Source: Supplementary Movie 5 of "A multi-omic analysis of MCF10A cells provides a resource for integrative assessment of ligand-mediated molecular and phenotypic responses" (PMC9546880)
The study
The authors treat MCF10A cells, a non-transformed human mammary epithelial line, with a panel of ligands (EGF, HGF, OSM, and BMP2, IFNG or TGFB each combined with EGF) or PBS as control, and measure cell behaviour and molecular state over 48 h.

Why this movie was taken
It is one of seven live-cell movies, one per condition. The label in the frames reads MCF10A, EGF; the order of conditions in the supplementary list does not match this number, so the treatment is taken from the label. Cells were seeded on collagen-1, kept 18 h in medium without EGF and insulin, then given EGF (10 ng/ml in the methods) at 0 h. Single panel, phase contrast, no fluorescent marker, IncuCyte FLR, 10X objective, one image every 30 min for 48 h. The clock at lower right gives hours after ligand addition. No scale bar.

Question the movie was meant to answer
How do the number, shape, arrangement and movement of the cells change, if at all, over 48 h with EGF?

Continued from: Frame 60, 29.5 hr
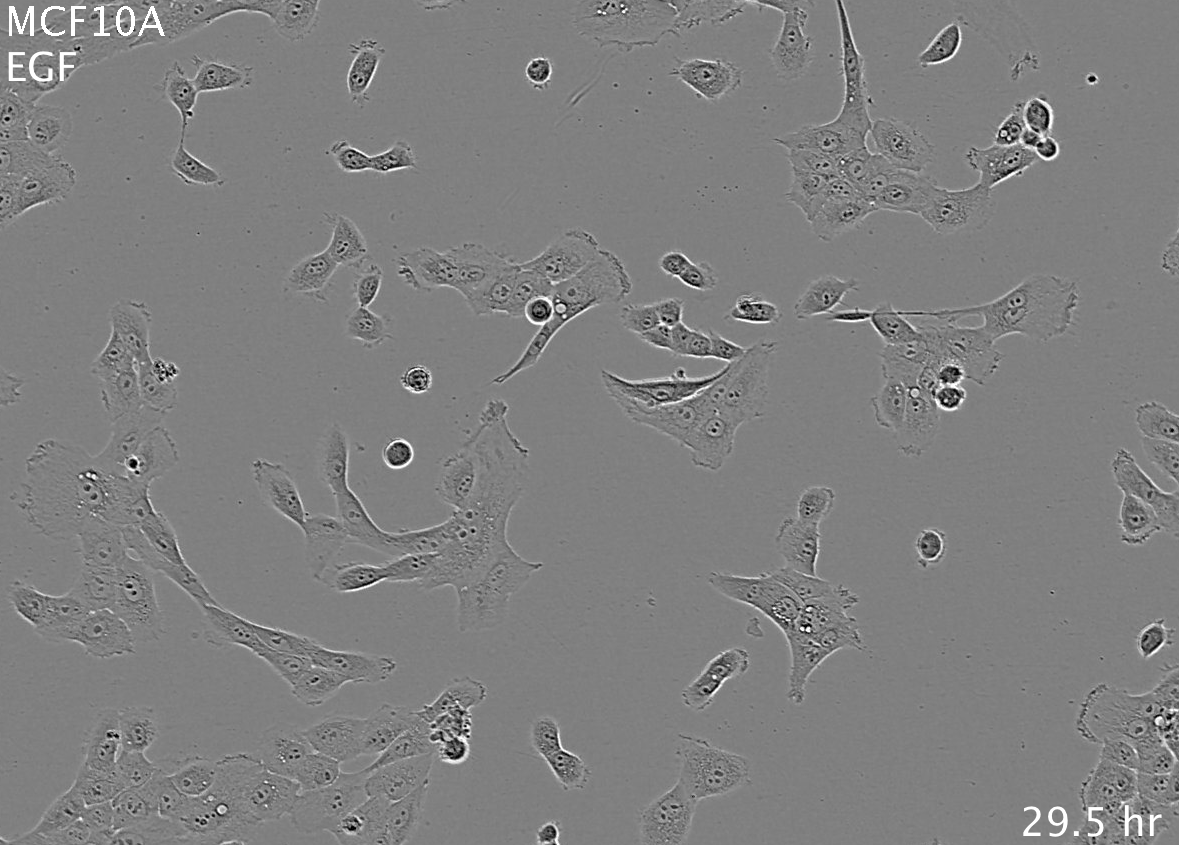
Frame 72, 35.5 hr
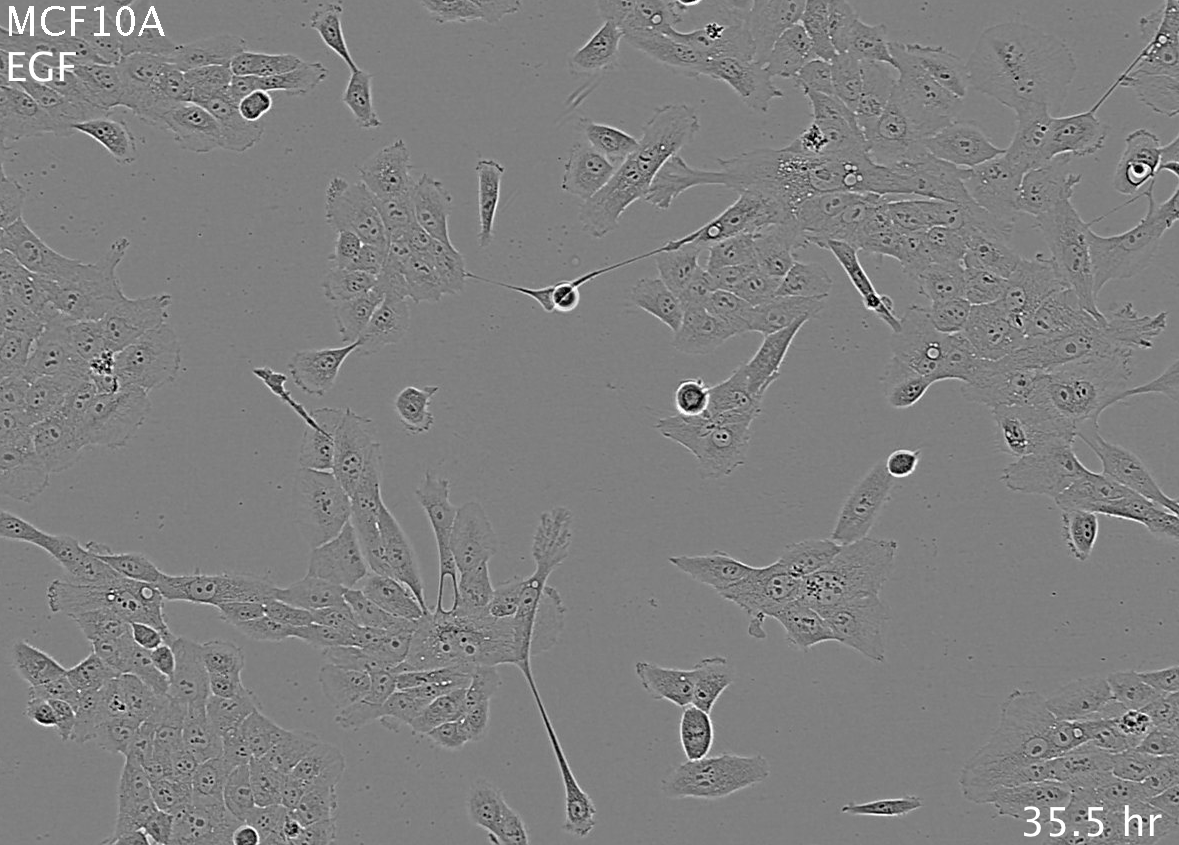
EGF-treated cells have now moved from scattered islands toward continuous sheets, because division and new contacts fill gaps faster than traction opens them. The split halves of the right-hand island are bridged again by 33.5 h, inside a sheet reaching the upper chain, so that break was temporary. The former fan-shaped sheet and the lower-left island fuse by 33.5 h, and small upper-left groups gather into one packed cluster, probably through cadherin contacts.

Proliferation feeds this. Beside the central trio, rounded cells form a group of about four by 32.5 h and respread by 33.5–34 h, consistent with near-synchronous divisions; round pairs also enter the lower-left sheet.

Tension persists: the chain joining the new cluster and right-hand sheet thins to filaments around a cell that stays round throughout, so mitosis is unlikely. A lower leader pulls a long tether within an hour. The trio's dark spindle, released at one end, is round by 34.5 h and still undivided, so recoil or mitosis is possible. Blebbed clumps remain within sheets, possibly dying cells.

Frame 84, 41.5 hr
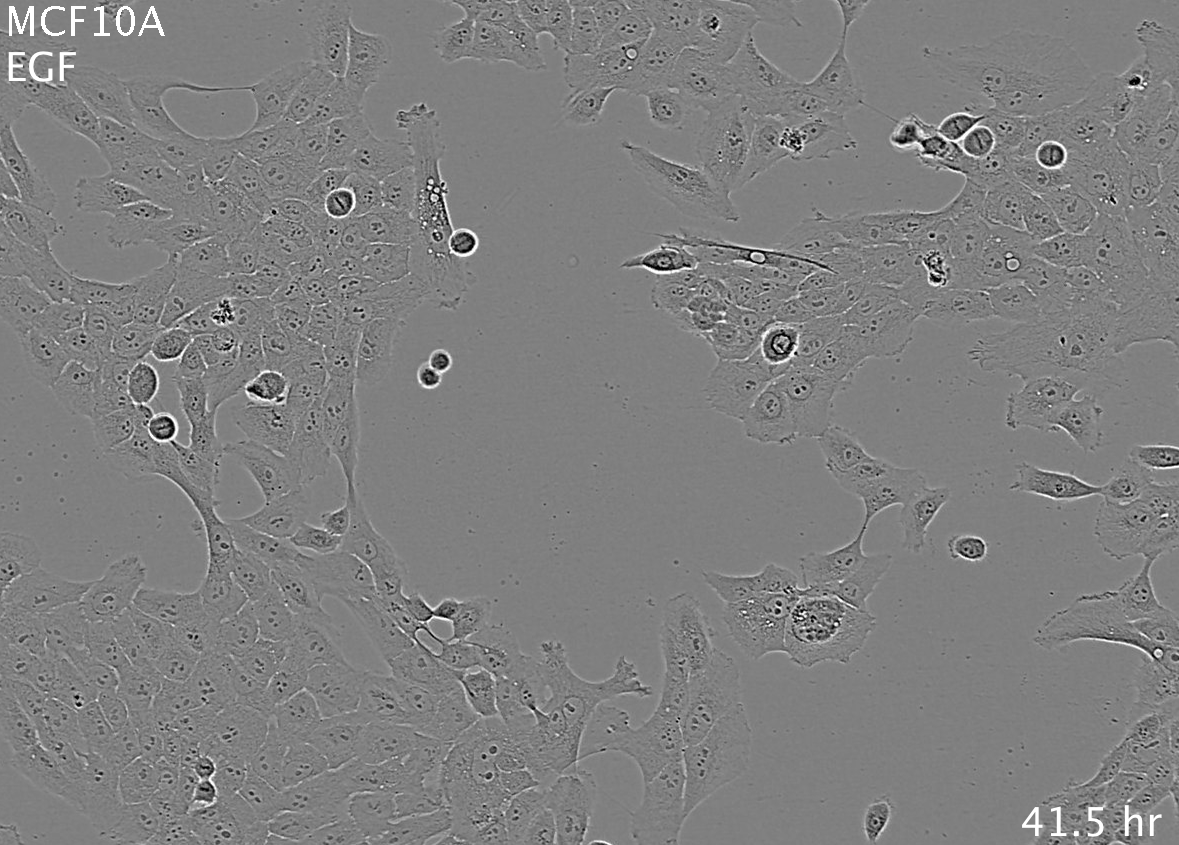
EGF-treated cells keep dividing inside packed tissue, so contact has not yet visibly stopped the cycle. The left-hand islands merge through narrow bridges by 39.5 h, and their holes shrink as lamellae meet. About ten small or rounded cells dot the upper-left sheet at 40.5 h, several in pairs, yet most have respread within 30 min, consistent with a brief local mitotic burst. Above the right-hand sheet, a barred cell at 38.5 h is a pair by 39.5 h.

Migration persists: a vesicle-rich cell pulls out of the right-hand sheet, trailing a long tail until 40.5 h, and by 41.5 h apparently lies against the left-hand sheet, so cells still exchange across the gap.

A dark spindle in the right-hand sheet breaks into a row of blebs by 37 h and leaves a lasting clump, probably apoptosis, which supports that reading of other clumps. The round cell on the chain loses its left tether, then elongates by 40.5 h. The trio's rounded cell apparently stays round throughout, making recoil or normal mitosis unlikely and arrest or death more plausible.

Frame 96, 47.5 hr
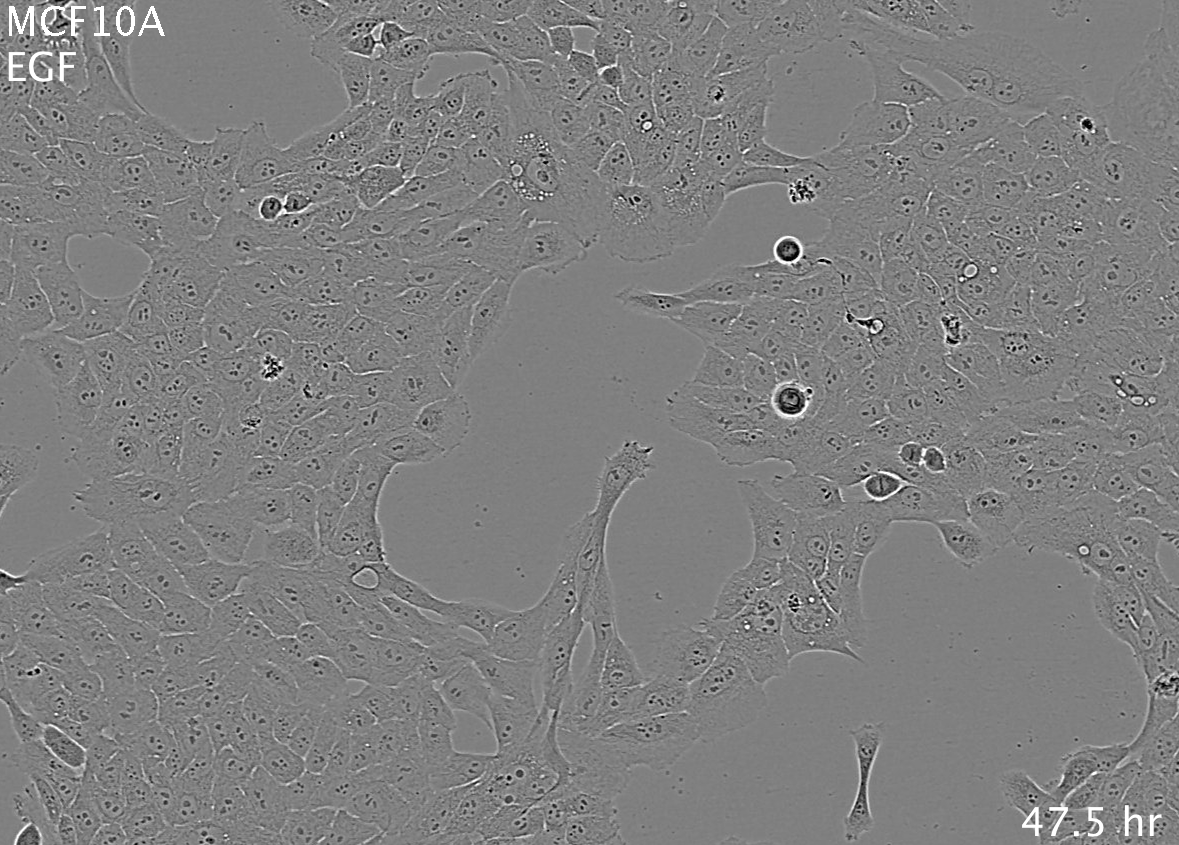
EGF-treated cells have now fused most islands into an epithelial sheet, as migrating edges meet and cadherin contacts probably hold. The upper sheet reaches the left-hand sheet by 46.5 h and links to the right-hand sheet by 47.5 h, while the right-hand sheet extends down to the lower central group. From the lower sheet, a fan-fronted leader draws a file of cells into the remaining gap, so migration is largely collective, although open collagen remains.

Division continues at edges, inside the sheet and in isolation: a lone spindle becomes a round pair at 46.5 h and two respreading, still-linked daughters by 47.5 h, and a barred cell sits beside a round pair at the right-hand sheet's lower margin. A very large flat cell within the right-hand sheet rounds into an oversized sphere by 46 h, cleaves by 47 h and is two flat cells by 47.5 h. Contact therefore has not visibly halted cycling, nor does large size prevent division.

The former chain cell, a dark spindle above the trio, retracts into a ball by 45 h while its process fragments, probably dying. The trio's persistently round cell bears small blebs by 46.5 h, favouring death too. The domed, granular lower-central body flattens by 43.5 h, so vesicular bodies are not all dying.

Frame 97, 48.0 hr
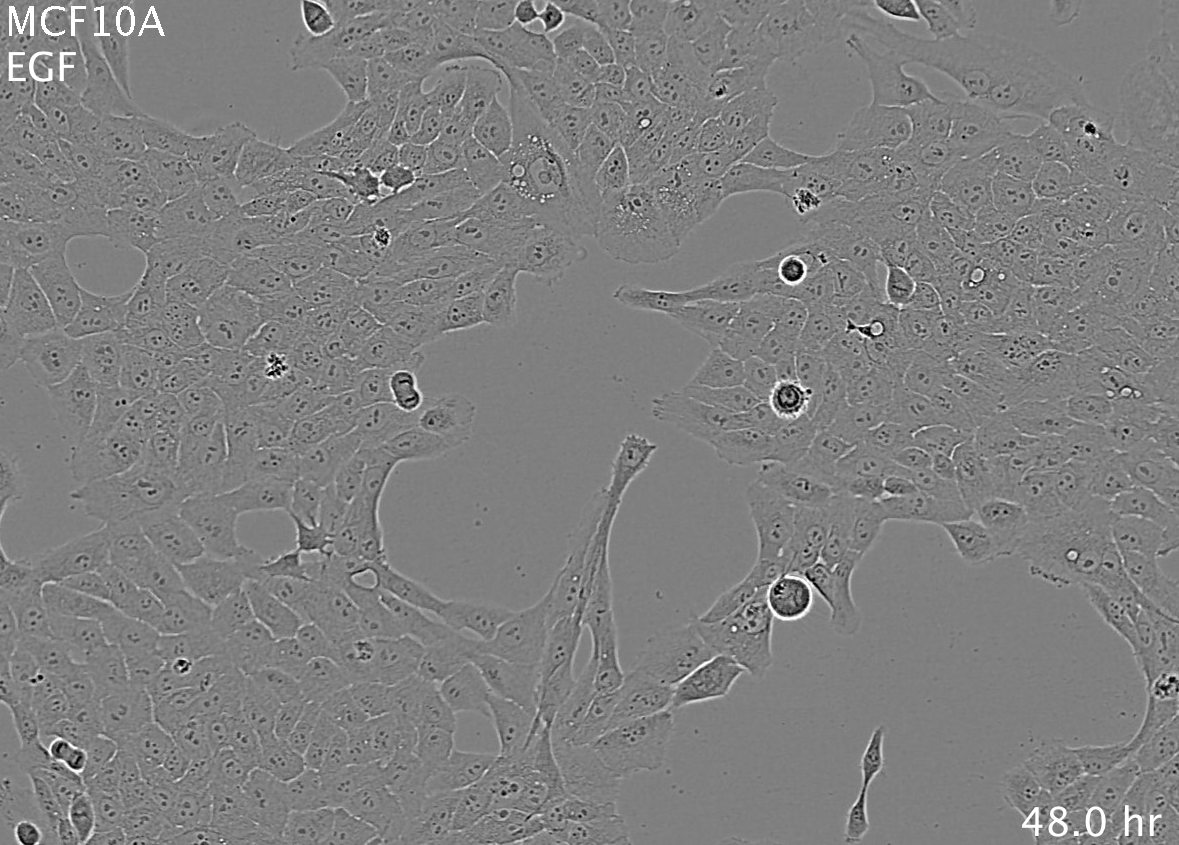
EGF-treated cells are still dividing at 48 h, even where neighbours surround them. The barred cell at the right-hand sheet's lower margin becomes two small daughters that are already flattening, and the round pair beside it respreads into the sheet. A new barred cell appears higher up, and flat or oval cells give way to doublets at the left-hand sheet's margin and in the lower-left sheet. The isolated daughters crawl apart, thinning their bridge.

In the group hanging below the right-hand sheet, a large, granular flat cell rounds within 30 min into a sphere about one and a half times the diameter of ordinary mitotic cells here. Mitotic entry, perhaps of a polyploid cell, is likely, because similarly large spheres divided at 28.5 h in this group and at 47 h in the right-hand sheet; detachment is possible and the movie ends first. The trio's persistently round cell is now fringed with blebs, strengthening the case for death.

The fan-fronted leader narrows as its lamella shrinks, and nearby cells contract, so gaps persist. Overall, EGF turned sparse, rounded cells into motile, proliferating sheets, without yet closing the monolayer.

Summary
MCF10A cells divide and migrate when EGF activates EGFR; in other work this runs through ERK and PI3K, and starved MCF10A cells hardly cycle until growth factors return (PMC5886578). Integrins let them pull on collagen, while cadherins let them hold or regain neighbours. At 0 h the deprived cells were sparse, either compact singles or narrow small groups. Ruffled lamellipodia appeared by 1 h and many rounded cells had flattened by about 6 h. The first links broke from 3 h, and the first complete divisions came at 6–8 h, probably in cells already past the G1 block.

To about 24 h traction dominated: leaders stretched links into tethers, which snapped and recoiled, though many cells soon rejoined others. Divisions became more frequent from 14–15.5 h and clustered around 19–23 h. Daughters either crawled apart or joined islands. After about 26 h, division and new contacts outpaced separation, so islands grew, split and fused. By 41.5–48 h most had joined into sheets with shrinking holes. Cells still divided inside these sheets and a few apparently died, but open collagen remained at 48 h.

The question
Number: cells rose from roughly 60–70 to several hundred (a rough estimate from the 0 and 48 h frames), through visible division (from 6.5 h, more often at 14–23 h and later) plus an unknown amount of entry from outside the field.

Shape: many compact or narrow cells spread by 6 h, passed through spindle and ruffled forms (18–22 h), and ended mostly flat and polygonal (48 h).

Arrangement: small groups scattered, then grew and fused (29.5, 35.5, 48 h); cells covered roughly a tenth of the field at 0 h and about three quarters at 48 h.

Movement: individual migration and tether-breaking gave way to largely collective movement, although some cells still left the sheets.

The movie answers clearly that all four changed, but only partly how much, because cells were not tracked. The study's PBS movie supports EGF as the cause: there a few cells spread or joined, but most stayed almost in place, covered area stayed at about 3–5%, and blebbed bodies accumulated. That field began with about a third of the covered area, so density may add to the difference.

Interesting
1. Scattering was reversible under one ligand: links snapped from 3 h to about 29 h, yet broken islands reconnected by 33.5 h. In rat liver epithelial cells EGF loosens cadherin junctions within minutes (PMC7140442), so density may here shift the balance from traction back to adhesion. I am sure of the sequence, not the cause. Seed at several densities with an E-cadherin reporter and an ERK biosensor, with and without cadherin-blocking antibody.

2. Divisions came in clusters, among neighbours at 19 h and more widely at 23 h; a local one at about 40.5 h rests mainly on rounding and did not stand out across the whole field. Shared release from G1 or inherited timing could explain this. I am moderately sure of the clustering. Track lineages with H2B and FUCCI reporters and compare sisters with unrelated neighbours.

3. A few very large flat cells lay among small ones, and they can divide: oversized spheres cleaved at 28.5 h, after a dark bar, and at 47 h, and another rounded at 48 h. That argues against senescence for those cells; polyploidy after an earlier failed cytokinesis remains a guess. Follow them with H2B imaging beyond 48 h, score spindle poles and daughters, then measure DNA content.

